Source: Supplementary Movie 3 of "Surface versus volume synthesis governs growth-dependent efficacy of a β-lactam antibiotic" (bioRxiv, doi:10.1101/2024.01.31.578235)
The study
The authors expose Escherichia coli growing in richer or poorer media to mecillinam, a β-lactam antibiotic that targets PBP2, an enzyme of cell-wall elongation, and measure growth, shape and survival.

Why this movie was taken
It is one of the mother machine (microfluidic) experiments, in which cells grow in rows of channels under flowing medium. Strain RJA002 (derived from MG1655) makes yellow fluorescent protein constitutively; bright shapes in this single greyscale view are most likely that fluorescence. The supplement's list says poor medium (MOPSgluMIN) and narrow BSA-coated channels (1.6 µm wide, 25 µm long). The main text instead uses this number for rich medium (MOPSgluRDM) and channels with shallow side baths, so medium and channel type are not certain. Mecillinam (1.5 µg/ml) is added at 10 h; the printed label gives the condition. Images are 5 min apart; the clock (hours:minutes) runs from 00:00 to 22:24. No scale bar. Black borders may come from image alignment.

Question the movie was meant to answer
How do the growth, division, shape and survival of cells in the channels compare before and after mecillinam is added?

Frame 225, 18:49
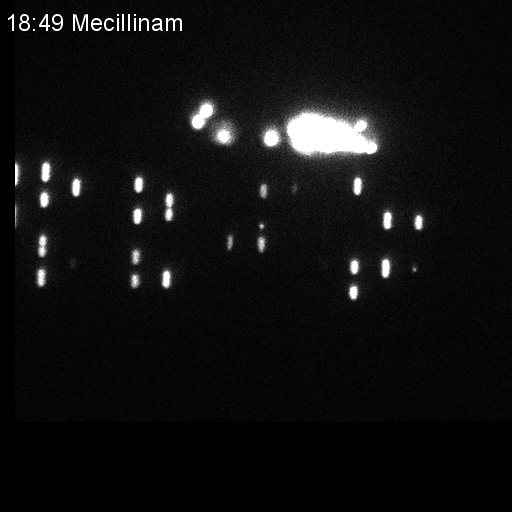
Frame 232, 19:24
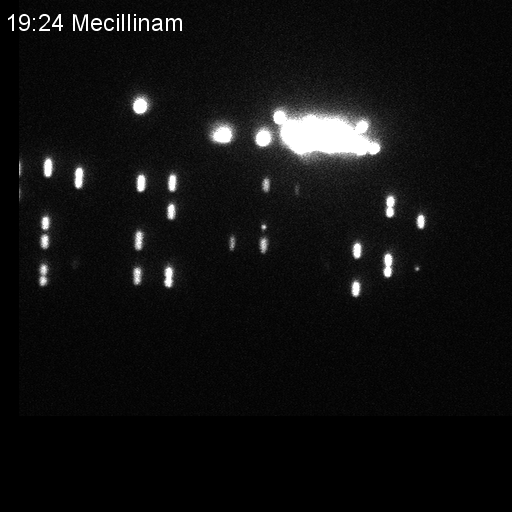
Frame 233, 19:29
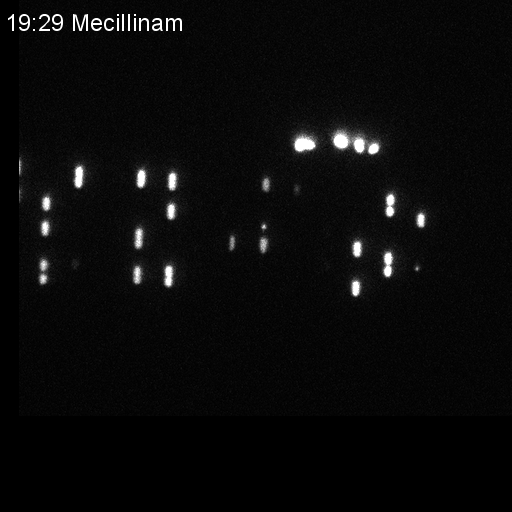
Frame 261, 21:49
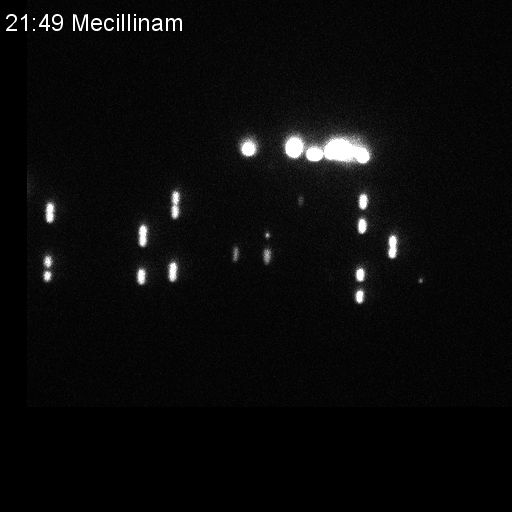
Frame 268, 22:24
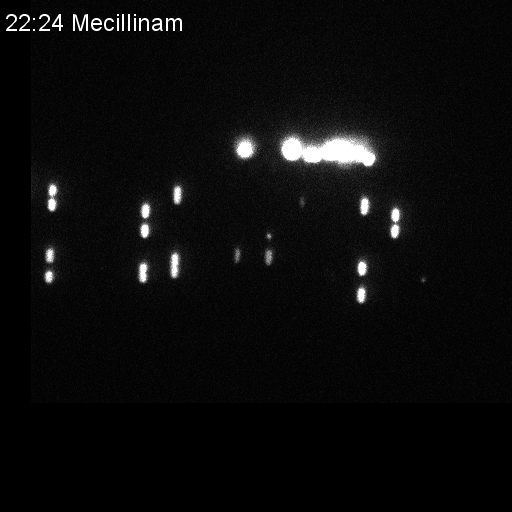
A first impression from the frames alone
In the same medium and drug, cells outside the channels become broad round bodies while channel residents stay short, dividing rods. Frames: after the cluster washes off, the remaining bodies are round and up to about 2.5 times a channel cell's width by 22:24. The isolated one enlarges steadily from about 20:09. Channel cells plateau at about 27% extra width and keep making equal sisters. Inference: slow growth in poor medium may not be enough to preserve shape under PBP2 inhibition; confinement, or different nutrient supply outside, seems to matter as well. If so, the channel data alone would overstate how well cells tolerate the drug. Saturation and stacking exaggerate size outside.

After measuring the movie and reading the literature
Drugged bacteria round up only outside channels
In one recording of slow-growing E. coli under mecillinam, every separable body outside the narrow channels was wider than every channel cell, up to about twice as wide and often round; the paper already reports the same contrast in rich medium.

What is missing comes first. The cause needs free and trapped cells in the same poor medium, imaged unsaturated and in depth. This movie is one field with saturated outside bodies, so the shape difference is seen and its cause is inferred.

Mecillinam blocks PBP2, which E. coli needs to build side wall at a fixed width. The first reader saw outside cells turn broad and round while channel cells stay short rods. That is there. At frame 232, 3 of 3 separable outside bodies are wider than all 18 channel cells (14.6-18.0 px against at most 8.6); at frame 245, 4 of 4 against 15. Not all are round: doublets occur, and the narrowest is only 10.3 px. The isolated body ends 2.1-2.3 times as wide as channel cells at grey levels 60-245, about 2.5 times in a fit allowing for clipping and blur.

Some details change. The cluster leaves at frame 233. The isolated body arrives defocused, and its outline grows only from about frame 250. Channel cells widen more than the stated 27%: 38% at half maximum, more after de-blurring, so the plateau may be contact with the wall (inference).

One cell at a channel mouth gives the best time course: 7.1 to 9.4 px in 110 min, while the widest channel cells stay at 7.8-8.1 px. Light from outside bodies rises at 0.28-0.29 per hour, a lower bound. Channel cells lengthen at 0.28-0.44 per hour in 7 of 12 windows; 5 windows were flat. This weakens, but does not exclude, a nutrient difference.

In rich medium, Movies 2 and 4 show swollen or round outside cells. Confinement setting shape is the best explanation, about 80%.

The paper holds most of this. Fig. 5d contrasts rod-shaped confined and exited cells with large round unconfined ones in rich medium. Fig. 1c shows poor-medium bulk cells round, small and dividing, so slow growth was never said to preserve shape. Bulk counts rise under drug (Fig. 1b), and no remaining outside body is seen to lyse, so overstated tolerance is not supported. Supplementary Fig. 3, the poor-medium plot, covers channel cells only to 16 h; its traces look by eye like Fig. 5b's, so I do not rely on it.

Left as new: the contrast within the poor-medium device, in one field, and gradual widening at a channel mouth, in one cell. No split in 135 min is about one channel cycle, so division failure is not shown.

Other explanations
Saturation and defocus only (10%): they inflate size; but the ratio is 2.1-2.3 at levels 60-245, and fitted blur falls (5.0 to 3.1 px) as fitted radius rises. Channel cells saturate less, so this is not fully matched.
Clumps or end-on rods (10% for the isolated body, higher for the row): one round lobe for 135 min and wider than an end-on channel cell; a vertical pair cannot be excluded, doublets do occur.
Nutrient difference outside (10-15%): would predict faster growth outside; measured 0.28-0.29/h is a lower bound, so this is weakened, not excluded.
Division failure outside as an added effect (15%): no visible split in 135 min, but channel cycles are about 100-120 min by eye.
Rich medium by mistake (3%): channel pitch equals Movie 1's and growth is near the paper's poor-medium rate.

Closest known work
Nearest: the source preprint 10.1101/2024.01.31.578235 (opened). Same strain, drug, device; confined and exited rods vs large round unconfined cells in rich medium, round small cells in poor-medium bulk culture. New here only: the contrast inside the poor-medium device (one field) and one cell's widening at a channel mouth.
PMC12528386 (passages read): A22 or compression widens E. coli; cells get rounder with A22 and mecillinam. Confinement there widens cells.
PMC12826052 (passages read): PBP2 inhibition rounds cells; slower growth at 30 C alone did not raise mecillinam MIC. No confinement.
PMC8372035 (passages read): beta-lactam bulging and lysis with cephalexin; not this.
PMC7576201 (search listing only): channel width sets E. coli width and division time; no drug in the listing.

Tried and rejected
A region first taken for the mouth cell (y 332) was a dim channel object; re-measured in checks. Fixed blur of 2.0 px drives pre-drug width to its bound, so that width is unresolved. Isolated-body radius before frame 250 not used as growth (blur and radius trade off). Five of 12 channel growth windows were flat (-0.07 to 0.06/h): probably exits and full channels, but not shown. Movie 2 automatic outside widths merged cells and were not used.

